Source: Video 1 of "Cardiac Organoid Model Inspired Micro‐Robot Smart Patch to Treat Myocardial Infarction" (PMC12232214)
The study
The authors expose human cardiac organoids (HCOs) to low oxygen and acidic medium to imitate the microenvironment after a heart attack, and test a treatment combining eggshell (calcium carbonate) microparticles with stem-cell exosomes.

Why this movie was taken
It is the "Normal" group, an HCO in standard maintenance medium (pH about 7.2) with no added acid and no treatment, incubated for 1 h without oxygen. Companion movies show organoids in acidic medium, untreated or treated. The frames look like transmitted-light microscopy; no fluorescent marker is mentioned. The first frame is labelled "20% O2-Normal" and the last "0% O2-Normal-1h", so the file seems to join a recording before hypoxia with one after it. The dark mass is the organoid. Scale bar 500 µm. The printed clock reads 00:00.00 in the first frame and 00:59.61 in the last, probably minutes and seconds; it does not cover the 1 h incubation, and whether it restarts between the recordings is unsure.

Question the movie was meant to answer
How does the organoid's beating, in frequency and amplitude, compare before and after 1 h without oxygen in normal medium?

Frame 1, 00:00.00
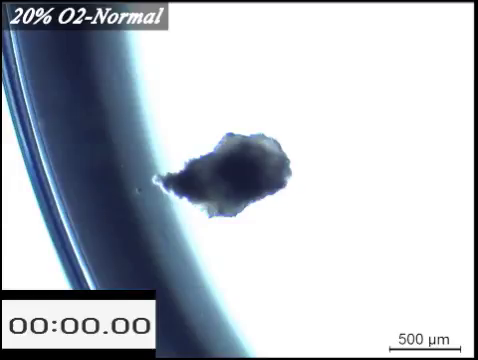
The organoid is a small piece of human heart-like tissue, resting near the curved well wall under ordinary oxygen. Its cell types can't be told apart without labels, but cardiac organoids usually contain cardiomyocytes with varying numbers of stromal and endothelial cells. In such tissue, spontaneously depolarising cardiomyocytes set the rhythm and gap junctions spread each action potential. Calcium entry triggers further release from the sarcoplasmic reticulum, myosin pulls on actin, and calcium is pumped back so the tissue relaxes. Frequency therefore reports mainly pacemaking and conduction, and amplitude mainly calcium handling, force and mechanical load.

Both depend on ATP, so an hour without oxygen tests how well the tissue copes once mitochondrial respiration stops. Medium near pH 7.2 leaves out the added acid of the companion groups, although glycolysis could still acidify the cells.

At this baseline the organoid is a compact, coherent mass, roughly 950 by 600 µm, tapering toward the wall. Its opaque centre and more translucent margins fit thick tissue thinning at its edges; they don't demonstrate a dead core. With no vessels evident, oxygen must probably diffuse inward, so the interior may already be poorly supplied. One still can't show beating or its phase; this outline is the reference for later displacement.

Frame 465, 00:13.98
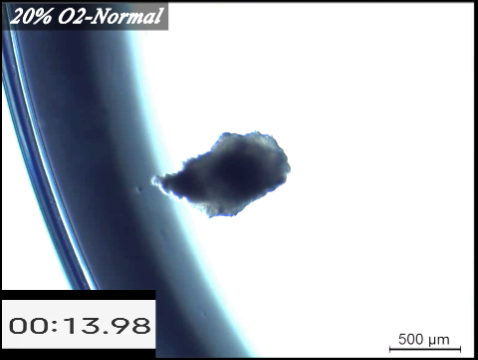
The organoid is beating. Between the clock's start and the current frame it contracts 13 times, about once every 1.15 s or 52 times a minute, and the last of these is under way now. A spontaneous, nearly steady rhythm means that pacemaking cardiomyocytes keep reaching threshold and that the excitation spreads through most of the tissue, because almost the whole margin moves in the same instant while the well wall stays put.

Each beat mainly twists or rocks the organoid by rather less than one degree. One translucent flank is drawn toward the narrow tip while the opposite flank moves the other way, and the margin typically travels 4–5 µm, up to about 8 µm at the flanks. A twist rather than an even squeeze probably means that the muscle is unevenly arranged, or that contact near the wall resists one side.

The quick part of the movement is over within roughly half a second, and the broad end then creeps back over the rest of the cycle. That fits myosin pulling while calcium is high, followed by slower relaxation as calcium is pumped back and the stretched matrix recoils. The outline returns nearly to its resting form each time, so beating leaves no contracture.

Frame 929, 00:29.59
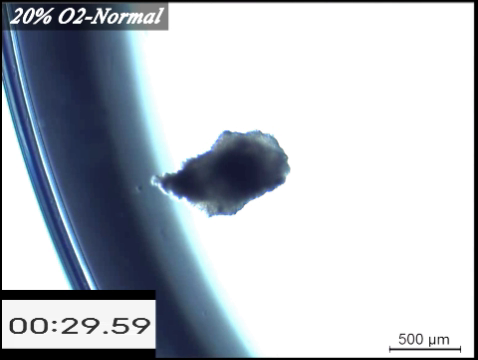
The organoid keeps beating, with 12 more contractions in this stretch, about one every 1.2 s or 49 a minute. The pacemaking cells are therefore firing at a nearly steady rate, and no beat group or long pause breaks the rhythm. Margin movement in the best-caught beats is still about 4–5 µm, so contraction has not visibly weakened; the smaller movements between them are probably beats seen only partway through.

Around 25 s the broad end stays slightly drawn toward the tip for more than a second, then contracts again before recovering. This could be incomplete relaxation, with calcium or bound myosin still holding some tension, or a small passive slip against the well bottom.

The current frame falls between beats, with the tissue at rest. Much of the slow shift of its outline is shared by marks on the well wall, so it reflects movement of the whole view rather than cardiomyocyte shortening. Across almost 30 s the oxygenated tissue relaxes after each beat and builds up no lasting contracture, as expected while ATP is plentiful enough to release myosin and drive the calcium pumps.

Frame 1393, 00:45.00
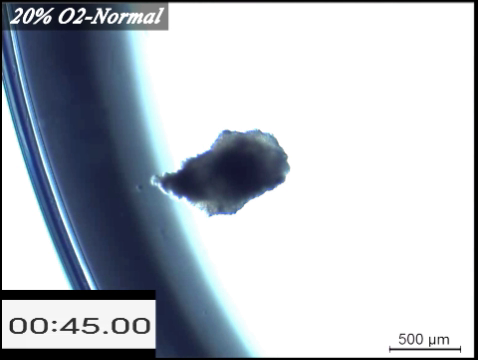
The organoid beats a little more slowly now. It contracts 11 times between about 30 and 45 s, roughly once every 1.4 s or 43 times a minute, against about 50 earlier. The slowing comes from longer rests between beats, so the pacemaking cells are taking longer to drift back to threshold. Oxygen is still present by the label, so hypoxia isn't the assumed cause; cooling outside the incubator, or settling after handling, could slow depolarisation in the same way, but neither was measured here.

The beats keep nearly the same strength. The margin still moves about 4–5 µm in the best-caught contractions, with the same opposed movement of the two flanks, so excitation probably follows the same route through the tissue and force is held up while the rate falls. Each time the broad end recovers before the next beat.

The current frame lies in a rest between contractions. The tissue has neither tightened, spread nor shed visible cells, so its junctions and matrix withstand repeated pulling.

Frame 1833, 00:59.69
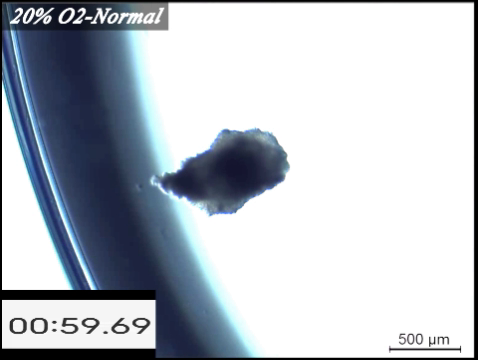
The organoid beats to the end of its minute at 20% oxygen, but the pacemaking cells have slowed further. About 10 contractions fall between 45 and 59.7 s, roughly one every 1.5 s or 40 a minute, and the rests between 48 and 52.5 s stretch to about 2 s. The current frame comes just after a contraction, so the broad end is still returning to rest, which accounts for its small offset.

The margin moves about 4 µm in the stronger beats, only slightly less than before, so frequency has changed more than amplitude. That pattern points to slower pacemaking rather than failing force or calcium release.

Over the whole minute the tissue contracts about 46 times and relaxes after each beat without lasting shortening, swelling or visible cell loss. This is the baseline for frequency and amplitude, though it was not perfectly steady.

The clock now reads 59.69 s with oxygen still present, later than the 59.61 s on the closing 0% frame, so timing must restart for the recording after hypoxia. Any difference seen there would follow an unfilmed hour in which ATP supply, calcium handling and pacemaking could all have shifted.

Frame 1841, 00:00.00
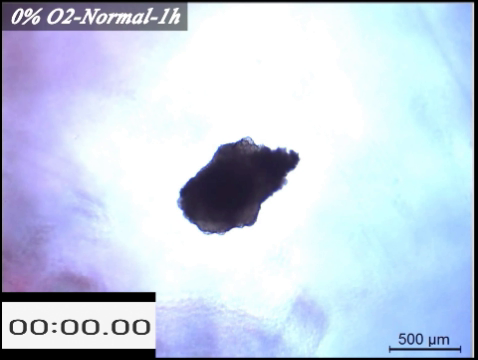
The organoid has come through an unfilmed hour without oxygen as one coherent piece, with its broad end, thinner margins and narrow projection still recognisable. It is probably the same tissue turned roughly half around and away from the wall. Its length, about 900–950 µm, is close to baseline, and no obvious fragmentation or shedding is visible. The projection looks blunter, but a different tilt could explain this as easily as mild contracture. The darker interior can't be read as cell death because the lighting has also changed.

Without oxygen, mitochondrial respiration should stop and cardiomyocytes would rely on glycolysis. In other cardiac tissue, accumulating phosphate and protons weaken myosin force, falling ATP can open potassium channels that shorten action potentials, and severe ATP loss produces rigor. The preserved form argues against massive contracture, perhaps because stem-cell-derived cardiomyocytes are often relatively glycolytic. Beating can't be judged from this first post-hypoxia view; it needs its own reference outline.

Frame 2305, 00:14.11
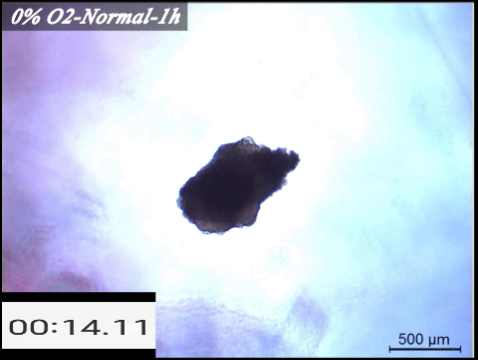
The organoid still beats after the hypoxic hour, but its rhythm has broken into pairs. Two small contractions occur while the clock still reads zero, then pairs come at about 4.2 and 4.9 s and at 12.3 and 13.0 s. Between the pairs the tissue lies still for about 5 and then 7.5 s. Under oxygen it beat about once every 1.2–1.5 s without such pauses, so the pacemaking cells now reach threshold in short runs and then fall silent.

Each contraction is also smaller. The margin typically moves about 2 µm, less than half its baseline movement, while the flanks keep the same opposed, twisting pattern. Excitation therefore still spreads through the tissue, but the muscle shortens less. In rat engineered heart tissue, contractile force also fell during 90 min of hypoxia [PMC7565486]. Phosphate and protons weakening myosin, or smaller calcium release, would be likely reasons, although neither is measured here.

The outline returns to rest after each pair, so no contracture is advancing and the myofilaments can still let go. That implies that some ATP remains, probably from glycolysis. The label doesn't establish whether oxygen stayed out during filming.

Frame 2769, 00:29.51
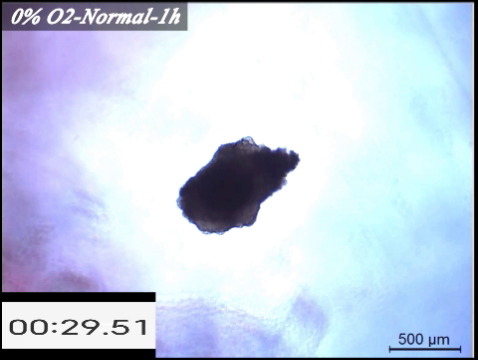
The organoid repeats the same cycle twice more, with pairs of contractions at about 19.1 and 19.8 s and at 25.9 and 26.8 s. Each pair follows about 6 s of stillness. Four contractions in this stretch, against 12 in the matching stretch under oxygen, make the drop in frequency plain, and most of it comes from the silent periods rather than from slower beating inside a pair.

The second contraction begins before the margin has fully recovered from the first, and the tissue then settles over another second or so. Some calcium or attached myosin probably carries over from one beat to the next. The silence afterwards could come from outward potassium current, including through channels that open as ATP falls, or from sodium pumping that pulls the membrane away from threshold after a run of beats. Pacemaking that persists but conducts only intermittently is another possibility, and movement alone can't separate these.

The typical displacement remains about 2 µm, so contraction is neither recovering nor fading. The margins show no swelling or blebbing and no cells visibly detach, so injury isn't visibly advancing.

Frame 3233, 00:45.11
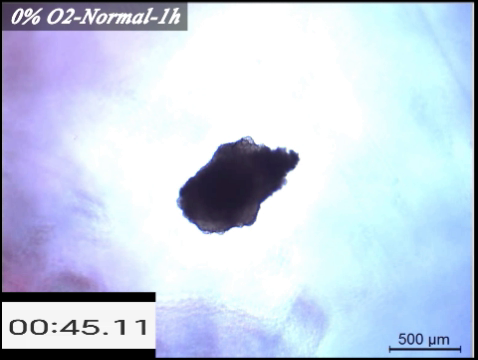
The organoid goes on beating in pairs, at about 31.7 and 32.4 s and at 39.7 and 40.4 s, and a new contraction is beginning near the current frame. The silent periods before these groups last about 5, 7 and 5 s, so groups begin every 6–8 s rather than at a fixed interval. A slow process, recovering over several seconds, probably gates the pacemaking cells, while a faster one spaces the two beats by about 0.7 s.

The amplitude stays near 2 µm at a typical margin, and the weaker second contraction of each group still moves the same parts of the tissue. Conduction therefore probably isn't breaking down progressively between the two beats; the second may find less calcium ready for release, or may start before the tissue has fully relengthened.

The unchanging small amplitude across the groups makes a brief disturbance at the start of filming unlikely as its cause. Lower force after hypoxia is the simplest reading, though the organoid now lies in another orientation and free of the wall, which alters how shortening appears as edge movement.

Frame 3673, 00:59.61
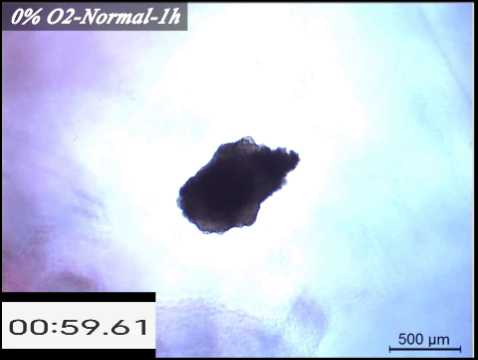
The organoid closes the minute with a pair of contractions at about 45.5 and 46.0 s and, after some 7 s of silence, a group of three at about 53.4, 54.4 and 55.5 s. The extra beat shows that the length of a run isn't fixed. Successive contractions in that last group become smaller, consistent with calcium stores or force declining during a run. The current frame falls in the silence that follows, with the tissue fully relaxed.

From the moment the clock starts, the tissue contracts about 17 times in this minute, in eight groups, compared with about 46 single, fairly evenly spaced beats under oxygen. Typical margin movement is about 2 µm compared with 4–5 µm. Pacemaking and contraction have therefore both declined, but neither has stopped, and relaxation still completes.

The preserved outline shows that function has changed well before the tissue comes apart. In other human cardiac organoids, hypoxia followed by reoxygenation likewise lowered beat amplitude and lengthened the intervals between beats [PMC11882745]. Near-neutral medium makes this group a reference for the acidic companions, where added protons could reduce force and calcium sensitivity further.

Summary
A cardiac organoid beats when pacemaking cardiomyocytes depolarise, gap junctions spread the action potential, and calcium lets myosin pull on actin. Calcium pumps then relax the tissue. Each cycle uses ATP, made mostly by mitochondria when oxygen is available.

At 20% oxygen (00:00.00–00:59.69), the organoid, about 950 µm long, beats about 46 times. Beats come singly, slowing from about one every 1.15 s to one every 1.5 s. Each twists the tissue by less than a degree and moves the margin typically 4–5 µm, up to about 8 µm at the translucent flanks. The tissue relaxes after each beat and builds up no contracture.

After an unfilmed hour at 0% oxygen, the clock restarts. Probably the same organoid, turned and away from the wall, is still coherent and about 900 µm long. It now beats in short groups, nearly always pairs, separated by about 5–7.5 s of stillness (00:00.00–00:59.61), and its margin moves only about 2 µm. It still relaxes fully between groups. Glycolysis probably supplies the remaining ATP, but neither ATP nor the oxygen level during filming was measured.

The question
Beating falls in both frequency and amplitude. Under oxygen (00:00.00–00:59.69) there are about 46 beats in the minute. After hypoxia (00:00.00–00:59.61) there are about 17, in eight groups that begin every 6–8 s. Within a group the beats are 0.5–1.2 s apart, so the lower rate comes from silent periods rather than from slower beats. Typical margin movement drops from 4–5 µm to about 2 µm, and the twist per beat from about 0.7 to 0.3 degrees.

The fall is large, but views about 0.23 s apart miss the peak of some beats, so amplitudes are lower limits. The organoid's new position may also alter its visible movement. This is one organoid without a matched hour in oxygen, so time and handling aren't excluded. Beating nevertheless continues in near-neutral medium; in the untreated acidic companion movie, the organoid's margin scarcely moves after its hour without oxygen.

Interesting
1. Single beats give way to pairs and long pauses. Falling ATP may open potassium channels that hold the membrane below threshold, sodium pumping may silence pacemaking after each run, or conduction may fail intermittently. The pattern is clear; its cause is a guess. Voltage and calcium imaging, with a potassium-channel blocker such as glibenclamide, would separate failed pacemaking from failed conduction.

2. The oxygenated organoid already slows from about 52 to 40 beats a minute. Cooling on the microscope or settling after handling could explain this. The slowing is fairly certain and its cause unknown. Filming longer at controlled temperature, with an organoid kept in oxygen throughout, would show how much of the later fall belongs to hypoxia.

3. The twist keeps its sense and its opposed flank movements after hypoxia but shrinks. The same muscle layout and activation route probably survive while force falls, although altered contact with the well could also reduce the movement. Confidence is moderate. Calcium imaging with force measurement in a fixed mount, followed by troponin T staining, would distinguish weaker calcium release, weaker myofilaments and changed mechanical load.

